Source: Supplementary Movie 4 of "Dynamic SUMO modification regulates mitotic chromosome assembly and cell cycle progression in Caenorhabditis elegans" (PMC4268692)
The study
The authors use RNAi in Caenorhabditis elegans to deplete enzymes that attach or remove the small protein modifier SUMO, and film the first embryonic division in live embryos.

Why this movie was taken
It is part of a test of two candidate SUMO E3 ligases, GEI-17 (a PIAS relative) and MMS-21. The embryo expresses mCherry-SUMO(GG), a processed form that can be conjugated to proteins, and GFP-β-tubulin, which marks microtubules. Top row: mCherry on the left, GFP in the middle, merge on the right (mCherry red, GFP green); the lower part of the frame is black. Images every 10 s; the printed clock runs from 0'00" to 10'00". No scale is given. Which gene was depleted is not certain: the main text says gei-17(RNAi) for this movie, but its caption says mms-21(RNAi), and the next movie has the same caption. No label in the frames settles it.

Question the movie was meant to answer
Where is the SUMO signal found over time, relative to the microtubules, in a dividing embryo depleted of a candidate SUMO ligase?

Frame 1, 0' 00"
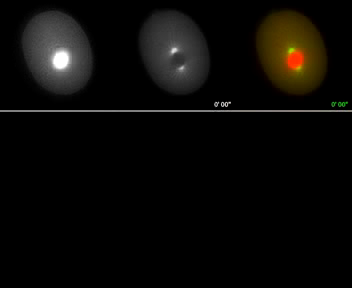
The one-cell C. elegans embryo is preparing for its first mitosis, with its nuclear compartment still closed. GFP-β-tubulin is excluded from a round nuclear area, and two centrosomes on opposite sides of it nucleate short asters, roughly along the embryo's long axis. This is probably late prophase, after the maternal and paternal pronuclei have met, although the two are not resolved here. The nucleus lies off-centre, perhaps because centration toward the cell middle is incomplete.

SUMO is attached to lysines on target proteins by the E1 and the E2 UBC-9, often helped by an E3 ligase, and removed by SUMO proteases. mCherry-SUMO is strongly concentrated in the nucleus, with a weaker pool throughout the cytoplasm and no obvious enrichment at the centrosomes. Nuclear import and conjugation to nuclear proteins could both contribute; the tag reports free and conjugated SUMO alike, and the nuclear signal is too saturated to show internal structure.

In other work, SUMO in dividing embryos gathers on metaphase chromosomes and then in the central spindle region between separating chromosomes at anaphase. The experiment asks whether that relocation survives loss of a candidate E3, either GEI-17 or MMS-21. Nuclear accumulation before division evidently persists in this embryo, but that alone cannot identify the depleted ligase.

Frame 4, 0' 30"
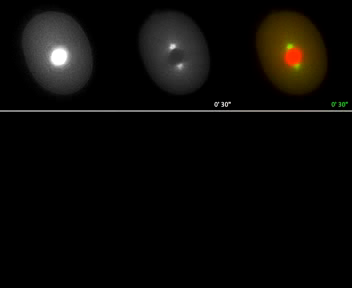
The nucleus and its two centrosomes are moving together toward the cell middle, which supports the earlier suggestion of incomplete centration. By 0'30" the nucleus has closed nearly half of its distance to the embryo's centre while the centrosomes stay attached on opposite sides, so the complex travels as a unit. The image before 0'20" repeats the first one, so how steady the movement is cannot be judged. In other C. elegans work, dynein pulling on astral microtubules drives much of this movement; the short asters here fit that, but no force is measured.

The tubulin-free area becomes rounder and slightly larger, and the centrosomes sit a little farther apart. The nucleus may be swelling by import or coming better into focus.

The nuclear envelope still works as a barrier: GFP-β-tubulin remains outside and mCherry-SUMO remains concentrated inside, so spindle assembly around the chromosomes has not begun. SUMO simply travels with the nucleus and gathers at neither centrosome. Because its nuclear signal is saturated, a modest change in amount, or any early loading on chromosomes, would not be seen.

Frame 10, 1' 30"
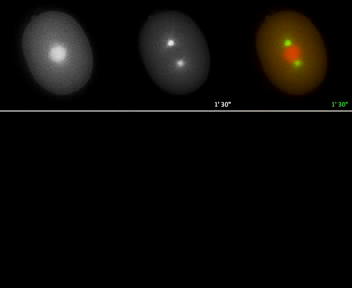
The nuclear envelope is losing its barrier function, so the embryo is passing from prophase into prometaphase. The tubulin-free area holds until about 0'50", grows shallower at 1'00"–1'10" and is level with its surroundings by 1'20". By 1'30" GFP-β-tubulin there slightly exceeds the neighbouring cytoplasm, so tubulin is beginning to gather where the nucleus was. mCherry-SUMO drops below saturation at 1'20" and falls further by 1'30", while the cytoplasmic signal rises slightly. This opposite change favours escape of soluble SUMO over bleaching. Tubulin entry seems to come first, but saturation could have hidden an earlier SUMO loss.

The remaining SUMO still fills a round, fairly even area, with no chromosome-shaped pattern. It may be nuclear protein still leaving, conjugates held near chromatin, or both. In other C. elegans work, the lamina goes first near the centrosomes and between the pronuclei but persists elsewhere until anaphase (PMC7544505), which could explain the preserved outline.

The centrosomes, brighter and more compact, still flank this area after a small further shift toward the cell middle. Tubulin has access to the chromosomes, but no spindle is resolved between the poles yet.

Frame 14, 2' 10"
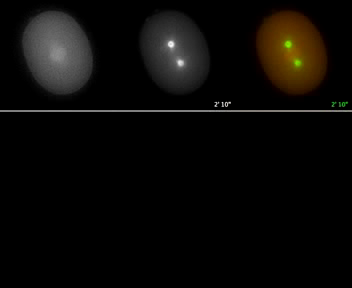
The embryo is in prometaphase, and its nuclear SUMO pool is mixing almost completely with the cytoplasm. mCherry-SUMO falls steeply between 1'30" and 1'50", then more slowly, leaving only a faint round patch by 2'10". The whole-embryo signal stays constant, so SUMO is redistributed, not bleached. This fits soluble protein leaving quickly at first and slowing as the concentration difference shrinks. The remainder could be slower-leaving protein or conjugates near the chromosomes. It is no longer saturated, yet shows no plate or chromosome shape. Strong chromosomal SUMO is therefore not visible so far, but metaphase may not have been reached, so this is not yet evidence of an E3 defect.

The centrosomes gain tubulin, and from 1'50" one shows a dimmer centre, probably because microtubules crowd the outer pericentriolar material. The poles draw slightly closer, probably because the nucleus no longer holds them apart and microtubules are engaging chromosomes. A tubulin haze between them builds steadily through the interval, probably soluble tubulin and the first spindle microtubules together.

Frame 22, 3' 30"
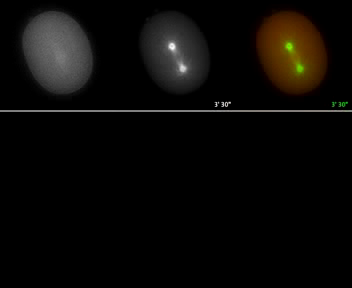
The embryo is assembling a bipolar spindle and has begun to lengthen it. GFP-β-tubulin between the poles grows from a haze into a narrow, weakly fibrous bridge, clearest from 3'20", as microtubules probably engage the chromosomes. Pole spacing stays nearly constant until about 2'50", then widens by roughly a fifth by 3'30". Nearly all of this comes from one pole moving outward. In other C. elegans work, stronger dynein-dependent cortical pulling draws the posterior pole outward, which may be happening here, although the embryo's ends are unlabelled. The elongation could be early anaphase, but only about 2 min 10 s after the envelope opened, late metaphase is likelier; there is no chromosome marker to decide.

mCherry-SUMO never gathers into a visible plate. Its round patch fades to a barely visible smudge around mid-spindle, and neither poles nor microtubules are enriched. The embryo's total SUMO signal does not fall, so bleaching is not the cause. A second embryo from this paper, with the same reporters and captioned mms-21(RNAi), already shows a bright SUMO bar across the spindle at this delay after envelope opening. The missing bar here therefore fits a strong E3 defect, although this compares single embryos.

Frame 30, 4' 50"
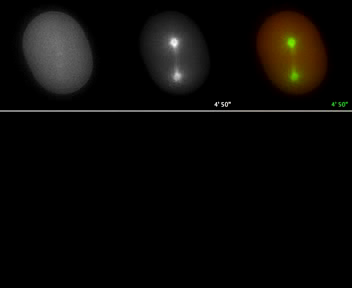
The embryo is in anaphase, with the spindle elongating and rocking across the cell. Pole spacing grows by over a third, fastest after 4'00". GFP-β-tubulin between the poles keeps its level until 4'00", then thins from 4'10", leaving two tapering half-spindles joined by a faint thread at 4'50", probably as chromosomes separate and central microtubules become sparse. This puts anaphase onset near 4'00"–4'10", though chromosomes are unlabelled. The link is weaker than in the paper's mms-21(RNAi) embryo, whose bundle stays bright at this pole spacing; variation between embryos or focus could explain that.

Rocking builds up from about 4'00", the poles swinging to opposite sides of the embryo's long axis, most abruptly between 4'40" and 4'50", when the spindle turns by nearly 40°. The pole that moved outward earlier swings about twice as far, supporting its identity as posterior. In other C. elegans work, such rocking comes from cortical pulling on astral microtubules, stronger at the posterior (PMC13340844). Cortical pulling therefore probably still works here.

mCherry-SUMO forms no clear band between the half-spindles, and its smudge has nearly gone. In the mms-21(RNAi) embryo a midzone SUMO signal remains visible, so its absence strengthens the case for an E3 defect, although dim SUMO cannot be excluded.

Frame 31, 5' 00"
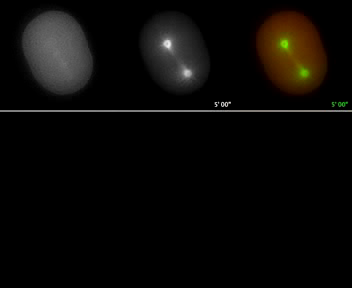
The embryo is still in anaphase, and its spindle swings back across the cell's long axis. It turns by about 30° in 10 s, and the poles end up on the opposite sides of the axis. The pole nearer its end of the embryo travels about one and a half times as far, as expected for the posterior pole. In other C. elegans work, force generators on opposite sides of the cortex alternately win this tug-of-war. Since 4'30" the tilt has reversed in every image, so a 10 s interval cannot give the true period or amplitude. Astral microtubules fan from the posterior pole toward nearby cortex, consistent with such pulling.

Pole spacing grows only about 5%, so most of the motion is rotation. GFP-β-tubulin still forms a faint straight link between the poles, so the half-spindles turn as one connected unit.

mCherry-SUMO shows at most two marginal peaks along this line, about a third and three-quarters of the way from anterior to posterior pole, with a dip between them. That spacing would suit separated chromosome sets better than a midzone band, but the peaks barely exceed the noise.

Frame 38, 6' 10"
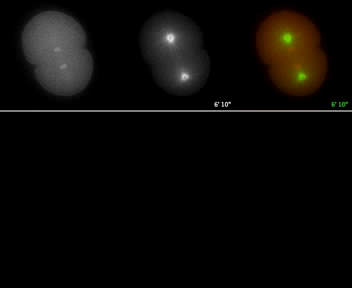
The embryo is now in telophase and cytokinesis, and its SUMO is collecting at two new sites. From about 5'10" mCherry-SUMO forms two faint but persistent spots on the pole-to-pole line, which brighten into compact, flattened patches, clearest from 5'50". Lying one on each side of the cleavage plane, well short of the centrosomes, they are probably the separated chromosome sets becoming daughter nuclei. SUMO could be imported as envelopes reform, conjugated on chromatin, or both; the tag cannot separate these. They hold the same relative places as the two marginal peaks at 5'00", which were therefore probably their beginning. No SUMO band lies between them; the paper's mms-21(RNAi) embryo has a third, midzone spot there.

The spindle stops its large swings and settles near the long axis, while pole spacing grows by about a sixth. The tubulin link dims and spreads into a few thin parallel strands. Cortex indents on both sides from about 5'10"–5'20", probably by actomyosin contraction, and the furrow passes between the patches. It marks out a smaller daughter around the presumed posterior pole, supporting that assignment. Division thus proceeds despite the depletion, though chromosome segregation errors cannot be assessed.

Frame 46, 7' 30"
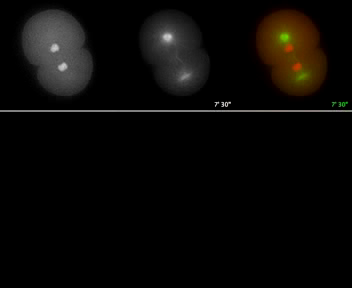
Both daughter cells are rebuilding their nuclei, and nuclear SUMO is recovering. The flattened mCherry-SUMO patches brighten, thicken and round up, fastest after about 7'00", with the posterior one brighter for much of the interval. This growth supports the daughter-nucleus reading: reforming envelopes probably import SUMO and its targets while chromatin decondenses. Conjugation on chromatin could contribute, so the recovery does not show that E3 activity is intact.

The centrosomes are leaving their mitotic form. The anterior ring becomes a broader, uneven mass, while the posterior one dims and stretches crosswise to the spindle axis. In other C. elegans work, cortical pulling flattens and breaks up the pericentriolar material as centrosomes prepare to split; that probably explains this asymmetry.

By 7'20", a thin, bent tubulin strand is visible between the nuclei, crossing near the furrow. It is probably midzone microtubules gathered by constriction, and it carries no visible SUMO. The furrow changes little in outline, and complete separation cannot be confirmed.

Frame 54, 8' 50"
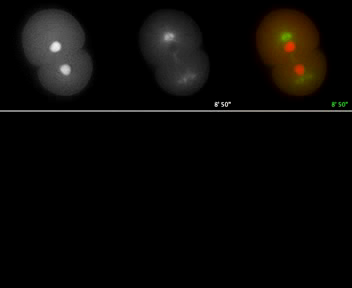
Both daughter nuclei are taking up SUMO and expanding, as expected of cells re-entering interphase. The small, lobed mCherry-SUMO masses become smooth and round by about 8'10", then keep enlarging and brightening while the cytoplasm dims slightly. That opposite change favours nuclear import, although some bleaching contributes. The anterior nucleus overtakes the posterior one in brightness, perhaps because its larger cell supplies more protein, or because of focus. A dark tubulin-free area appears at the anterior nucleus from about 7'50" and is clear by 8'50", supporting a restored envelope barrier. None of this shows whether E3-dependent conjugation is intact.

The nuclei move apart by roughly a fifth, mostly because the posterior one moves outward. Its centrosome shifts outward by a similar amount, so the two travel together, probably linked by microtubules.

The anterior centrosome keeps a dim-centred ring to about 8'30" and is breaking up unevenly by 8'50". The posterior one dims and spreads crosswise into fragments. Both fit pericentriolar disassembly, which in other C. elegans work is faster at the posterior centrosome, where pulling is stronger (PMC5829501). The midzone strand shortens toward the furrow and fades, probably as its microtubules compact and depolymerise, still without visible SUMO.

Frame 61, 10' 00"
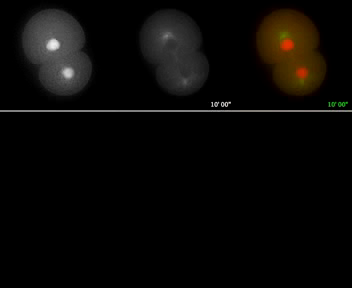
Both daughter cells now have interphase-like nuclei that hold SUMO inside and keep tubulin out. The anterior mCherry-SUMO nucleus keeps enlarging, while the posterior one changes little and softens slightly, perhaps from focus. A tubulin-free area becomes clear at the posterior nucleus too by about 9'40", so both envelopes have probably regained their barrier. The nuclei separate by roughly another quarter, each moving outward with its centrosome as the centrosomes also draw apart.

The centrosomes lose most of their mitotic microtubules. Posterior fragments give way to one small focus by 9'40", and the anterior ring remnants shrink and fade, which supports pericentriolar disassembly. The midzone strand is almost gone.

Across this division, SUMO leaves the nucleus, shows no clear chromosomal or midzone enrichment, then returns. The paper's mms-21(RNAi) embryo, with the same reporters, shows both enrichments, so they are detectable. This fits an E3 needed for mitotic SUMO relocation but not nuclear accumulation. It also makes GEI-17 the likelier gene depleted here, though single embryos do not settle that.

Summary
The embryo keeps SUMO inside its nucleus until the envelope opens, then rebuilds that pool in each daughter. At 0'00" mCherry-SUMO fills a tubulin-free nucleus flanked by two centrosomes, and the complex moves toward the cell middle. From about 1'00" to 1'30" tubulin enters and SUMO begins to escape, leaving only a faint patch by 2'10". A bipolar spindle forms by about 3'20". Its poles separate further, probably in anaphase from 4'00"–4'10", and it swings strongly at 4'40"–5'00", as expected from cortical pulling known from other work. SUMO reappears from about 5'10" in two patches, probably the separated chromosome sets, as the cortex furrows from about 5'10"–5'20" into unequal daughters. The patches round into nuclei by about 8'10". Tubulin exclusion begins to show at the anterior nucleus from about 7'50" and is clear at the posterior by 9'40", supporting restored envelope barriers. Meanwhile the centrosomes lose most of their microtubules by 10'00". Import, conjugation, or both could refill the nuclei.

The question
The movie answers most of it. SUMO is nuclear and separate from microtubules at 0'00", nearly uniform in the cell at 2'10"–4'50" apart from a fading central patch, and concentrated in the forming daughter nuclei at 7'30"–10'00". Centrosomes, spindle microtubules and the midzone strand never show clear enrichment, and no metaphase plate or anaphase midzone band appears. Other films of the paper show that such signals are detectable. An embryo with the same reporters, captioned mms-21(RNAi), has a bright SUMO bar at metaphase and midzone SUMO at anaphase. An embryo without RNAi in its caption has SUMO on its histone-marked plate, whereas ubc-9(RNAi) almost abolishes it. The embryo here resembles ubc-9(RNAi) at metaphase, which fits an E3 needed for mitotic SUMO relocation but not nuclear accumulation. Two films with the same caption but opposite SUMO patterns make GEI-17 the likelier target here, in line with the main text; GEI-17 is also the SUMO E3 needed for the ring complex in oocyte meiosis (PMC5222697). These are single embryos, and the tag cannot separate conjugated from free SUMO.

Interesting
First, SUMO gathers at the presumed chromosome sets from about 5'10", over two and a half minutes before tubulin exclusion begins to show. SUMO may load onto chromatin before the barrier is restored, or small nuclei may hide exclusion in out-of-focus light. About 2.5 min into anaphase this SUMO is roughly 1.5–1.8 times the cytoplasm here, over twice in the embryo without RNAi and only slightly raised in ubc-9(RNAi), so some conjugation may continue here. Confidence is moderate for the order, low for the cause. Imaging histone, an inert import reporter and non-conjugatable SUMO together would test it.

Second, the posterior centrosome stretches crosswise and fragments while the anterior one stays compact longer (7'30"–8'50"). In other work the posterior centrosome deforms along the embryo's short axis and disassembles faster, helped by stronger cortical pulling (PMC5829501), so this is probably normal behaviour. Confidence is high for the asymmetry, moderate for the cause. A SPD-5 marker in depleted and control embryos would test whether the depletion alters it.

Third, spindle elongation, rocking and furrowing proceed without visible mitotic SUMO enrichment, so such enrichment may be dispensable for gross division. Yet the tubulin link between the half-spindles is clearly weaker than in the mms-21(RNAi) embryo at similar pole spacing, so the central spindle may be affected; focus or embryo variation could also explain it. Confidence is moderate for the first point, low for the second. Histone and midzone imaging in several embryos, with measured knockdown and controls, would test both.

